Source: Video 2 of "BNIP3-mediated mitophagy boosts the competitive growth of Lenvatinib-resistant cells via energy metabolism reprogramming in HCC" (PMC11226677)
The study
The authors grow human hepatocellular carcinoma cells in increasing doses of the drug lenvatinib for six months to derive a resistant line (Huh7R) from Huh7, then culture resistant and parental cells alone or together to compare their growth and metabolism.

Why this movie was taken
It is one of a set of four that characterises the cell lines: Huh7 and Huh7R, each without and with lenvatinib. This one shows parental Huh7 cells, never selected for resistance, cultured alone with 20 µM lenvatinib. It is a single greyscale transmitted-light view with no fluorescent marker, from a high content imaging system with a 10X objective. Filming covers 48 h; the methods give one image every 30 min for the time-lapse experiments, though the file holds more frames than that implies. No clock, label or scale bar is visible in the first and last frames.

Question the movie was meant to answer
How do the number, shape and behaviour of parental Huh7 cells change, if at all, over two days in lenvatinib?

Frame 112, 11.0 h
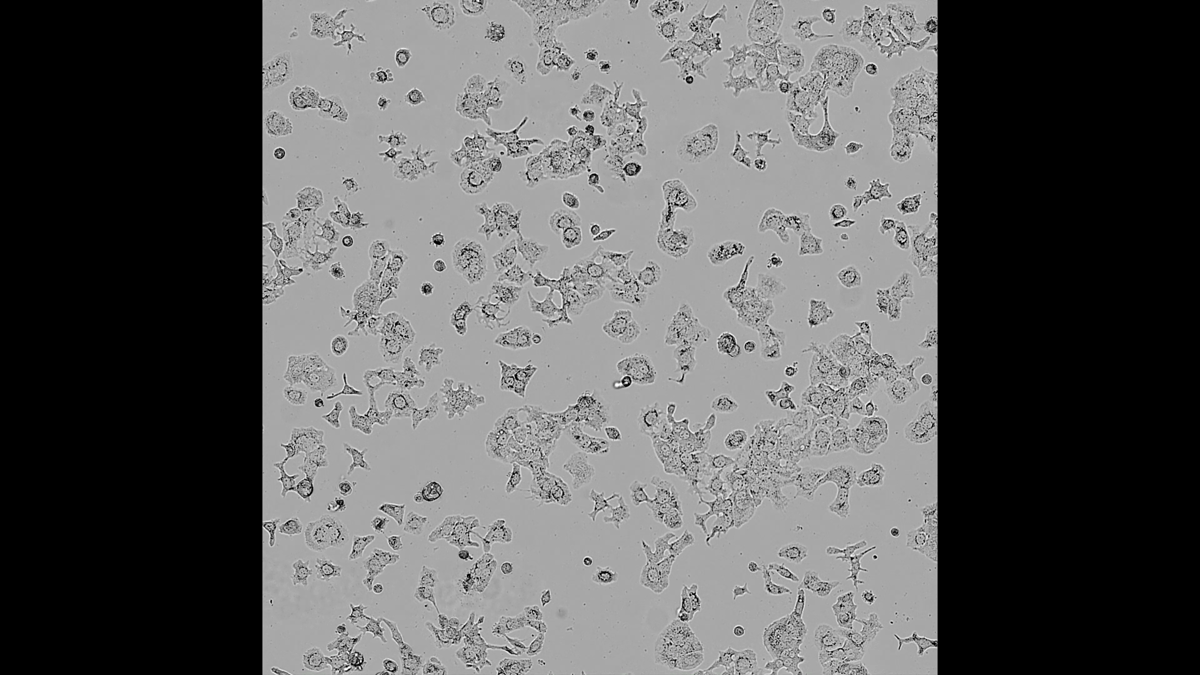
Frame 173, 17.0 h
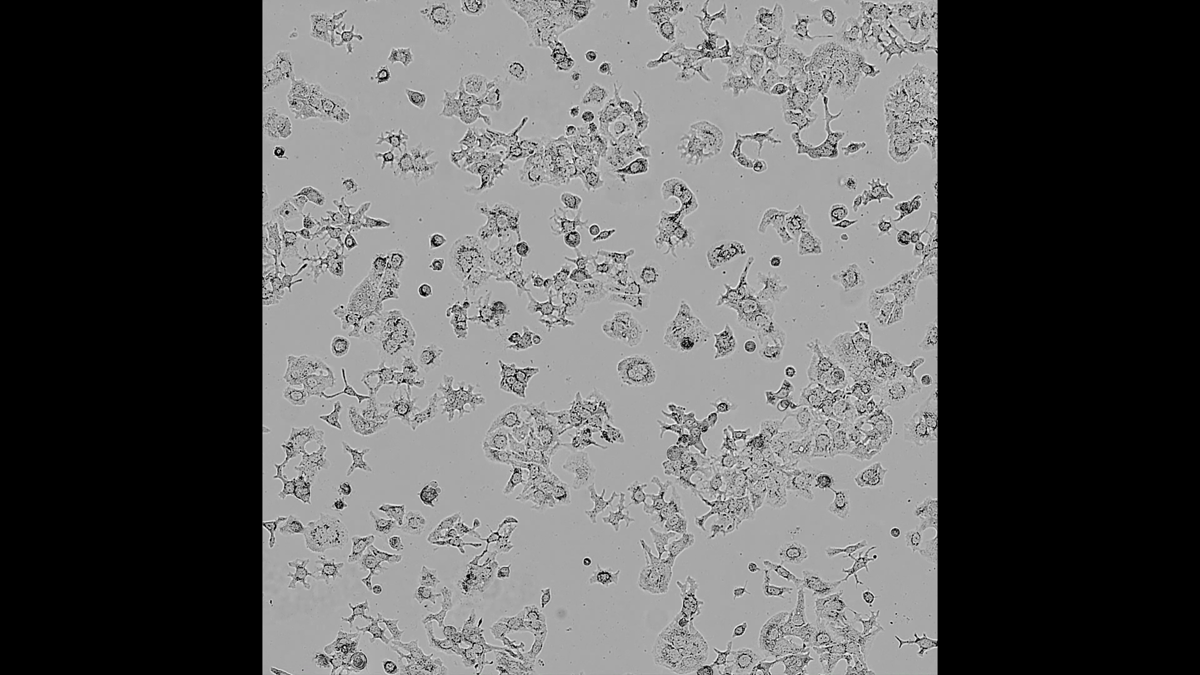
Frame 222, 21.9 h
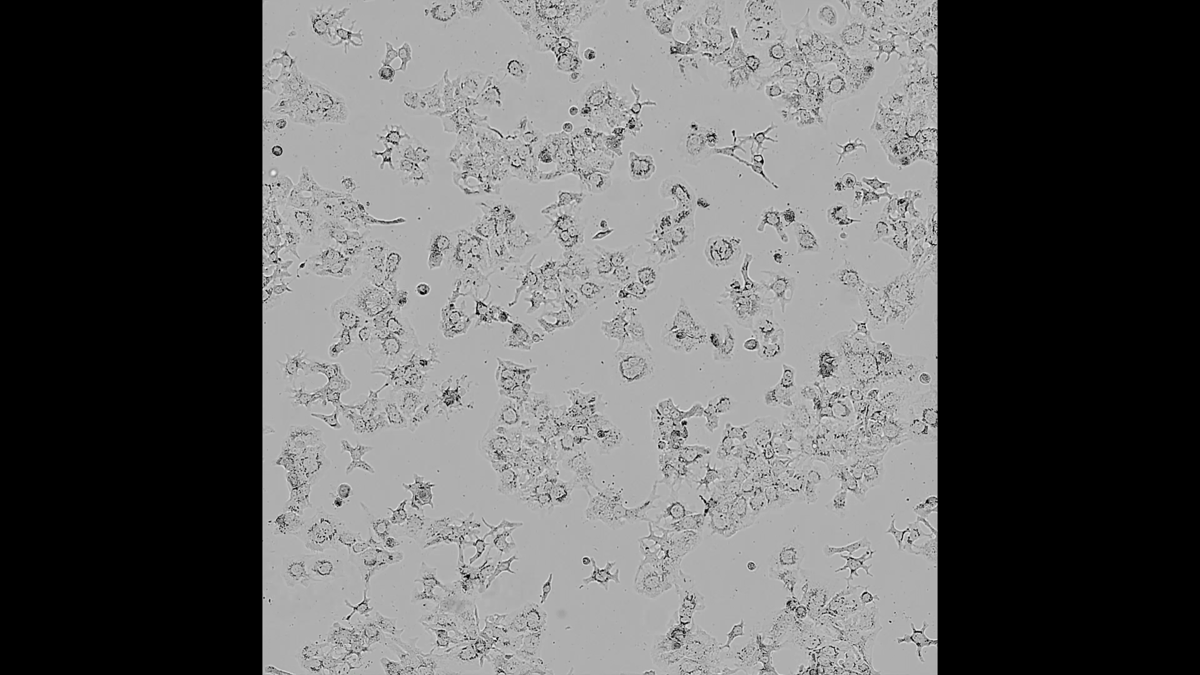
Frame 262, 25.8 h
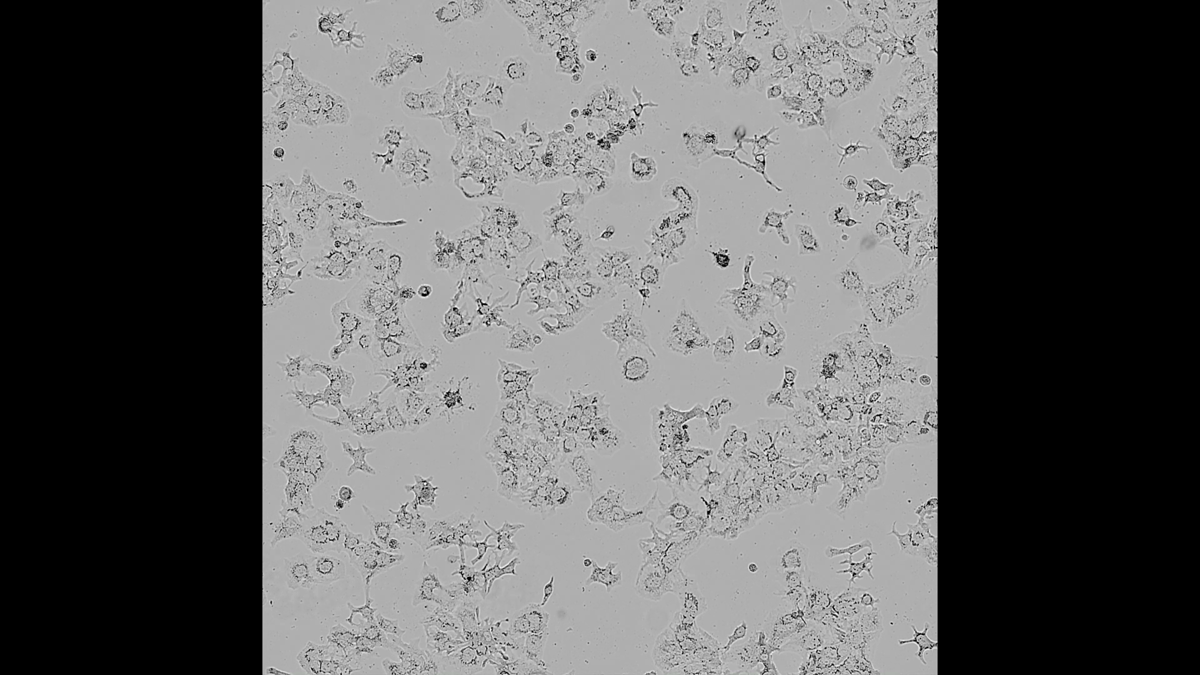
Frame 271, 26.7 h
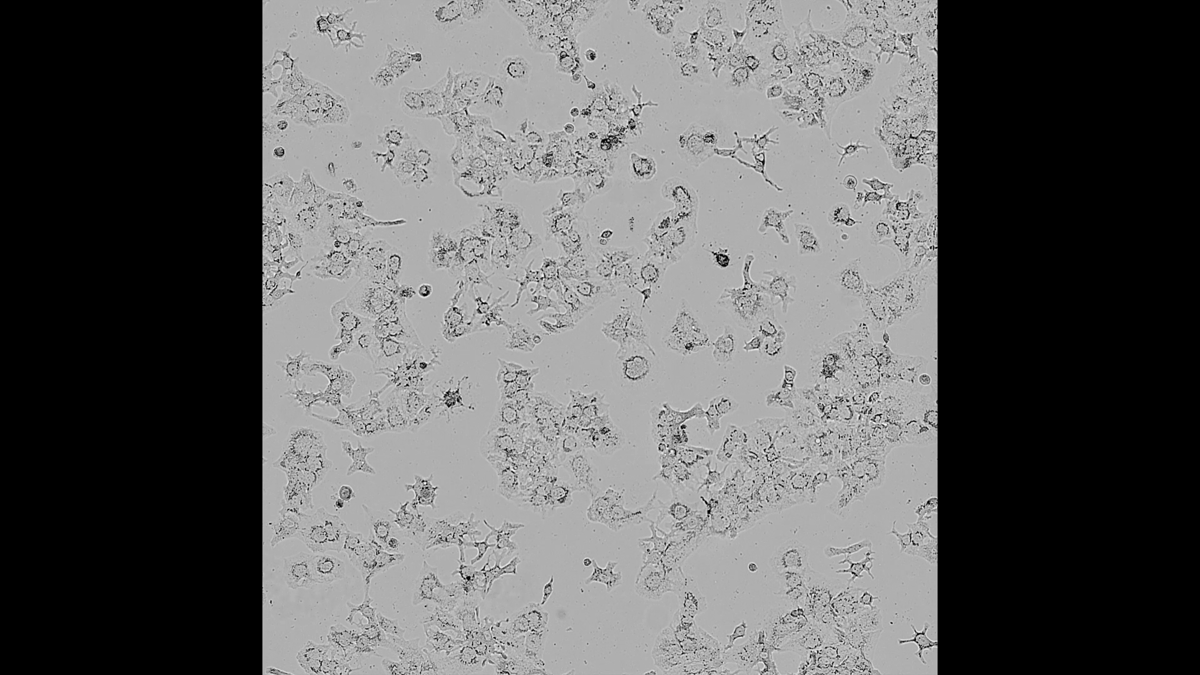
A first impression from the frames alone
A rounded cell stays on or in a spread neighbour and shrinks for about 18 h: possible cell-in-cell uptake. Seen: a thin cell below the triangular cell rounds by 12.3 h and sits on the triangle's lower edge. It becomes smaller and darker by about 20.5 h, lies within the triangle's outline after the recording break, and is only a small or faint spot by 28.8-32.8 h. No release is seen in the sampled images. Known: epithelial tumour cells can take up living neighbours (entosis) or clear dying ones (efferocytosis). Inference: the slow shrinkage in place could be engulfment and digestion, so some losses under lenvatinib may occur inside neighbours rather than by detachment. This would also feed the survivor and hide deaths from counts of floating cells. The body could instead lie on top and fragment, and continuity across the break is not proven.

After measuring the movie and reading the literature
Dying cell rests on neighbour, then abruptly vanishes
One liver cancer cell in lenvatinib rounded up, moved onto the edge of a spread neighbour for about nine hours and vanished between two images half an hour apart, so the apparent 18-hour shrinkage inside the neighbour came from joining it to another body that appeared only after a recording break.

What could not be tested comes first: one focal plane and no label cannot say whether the body was over or inside its neighbour, or how it was lost. What can be tested is the claim that it shrank in place for some 18 hours, and that fails for this one event.

The movie is 97 true images half an hour apart. The cell below the triangle is spread at 11.7 h and a ball by 12.2 h. Over about five hours it moves some 10 pixels up while the triangle's own edge moves about 4, so by about 17 h it lies within the host outline. That part of the observation is right. But the ball does not shrink: area stays at 150-184 pixels in 18 of 18 images and is largest at the end, while it darkens, as a dying cell might. Then darkness at its site falls from 50.5 to 13.7 in one step, matching bare host, with a free round cell nearby unchanged and the field still.

The body is missing from both remaining images before the break at frame 222, where correlation falls to 0.14 from about 0.70 and which all four cell-line movies share. Only afterwards is another, smaller dark body present elsewhere on the host. It keeps its size and hops along the edge, and blobs then lie on the neighbouring cell at 31.5-33 h. The first reader joined two bodies. The same body leaving and returning is possible, but that too is not digestion in place.

Evidence against simple shedding: extra granules lie on the host just after the loss, dots outside it appear only one image later, and no floating body is seen nearby. Fast uptake of fragments therefore stays at about 10%; shedding is about 80%.

One untreated event is similar: a round body touches a spread cell, moves onto its margin and is gone by the next image, though it looks smaller just before (Video 1). Abrupt losses end 14 of 84 tracks here and 19 of 107 in untreated cells, outside the break, with some false calls and most ends unclassified. No drug effect follows.

Entosis is established in Huh7, with degradation taking almost 10 h (PMC10787830), and entotic inner cells shrink in stages (PMC5624876); this body did neither. Neighbours are known to expel dying cells (PMC7810754). The source paper shows only a still of this condition and leaves entosis as a future question. Nothing new remains.

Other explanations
1) Efferocytosis with fragmentation in under 30 min. For: more granules on the host at frame 214; no floating body found. Against: host-site darkness returns to baseline in one image; two dots outside the edge at frame 219. About 0.10.
2) Partial or brief engulfment, then release. For: within the host outline for about 3 h; 4 of 13 inner cells exited in PMC5624876. Against: no resolved vacuole; surface position suffices. About 0.06.
3) Entosis or slow digestion over 18 h. Against: no shrinkage, one-step loss, host without the body before the break, mobile later blobs. Published degradation takes almost 10 h (PMC10787830). About 0.03.
4) Focus, drift or splice at the loss. Against: shift 0.4 px, neighbours unchanged. About 0.01. The recording break does account for the false continuity.

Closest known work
Nearest opened: PMC10787830 (passages): entosis in Hep3B and Huh7 under starvation, detachment or RND3 loss, shown by confocal and CLEM, degradation almost 10 h; sorafenib did not raise it. Same: Huh7, body over a neighbour. Differs: proven internalisation and gradual degradation; ours is lost in one step.
PMC5624876 (passages): adherent A431/MCF7, inner cell shrinks in stages; 4 of 13 exited. Differs: ours does not shrink.
PMC7810754 (passages): MDCK neighbours extend lamellipodia and expel apoptotic cells. Same: dying cell lost beside a neighbour. Differs: confluent monolayer.
PMC7247839 (not opened, abstract only): cell-in-cell structures in liver.
No lenvatinib cell-in-cell paper appeared in our searches. What is left as new: nothing.

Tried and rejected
Tracker, Videos 1-4. The strict first version missed the named event and was replaced; the second recovers it (area ratio 0.98, darkness after/before 0.26). No track had area ratio <0.6 (0 of 84, 107, 27, 56 ended tracks in Videos 2, 1, 3, 4); the first version had flagged one border object in Video 4, unchecked.
Painted shrinking bodies: 2 of 3 positions gave ratios 0.37 and 0.42; the third gave 0.67 with most images lost by merging with the real body. So movie-wide absence is weak.
Ends classified with the break removed: Video 2, 84 ended tracks: 13 at the break, 14 abrupt (10 on or near a cell), 10 moved, 2 fading, 45 unclassified. Video 1, 107: 8, 19 (17), 5, 5, 70. So most ends are not abrupt losses. The strips show false calls among the abrupt ones (e.g. Video 2 (855,68), a contracting cell). The two Video 2 fading tracks are still present afterwards; the five Video 1 ones were not viewed. One Video 1 body, (756,363), stayed on a cell for 47 images with signal at 0.59 of maximum before loss: a possible slow case, in untreated cells, unresolved. None of these counts is a death rate or a drug effect.

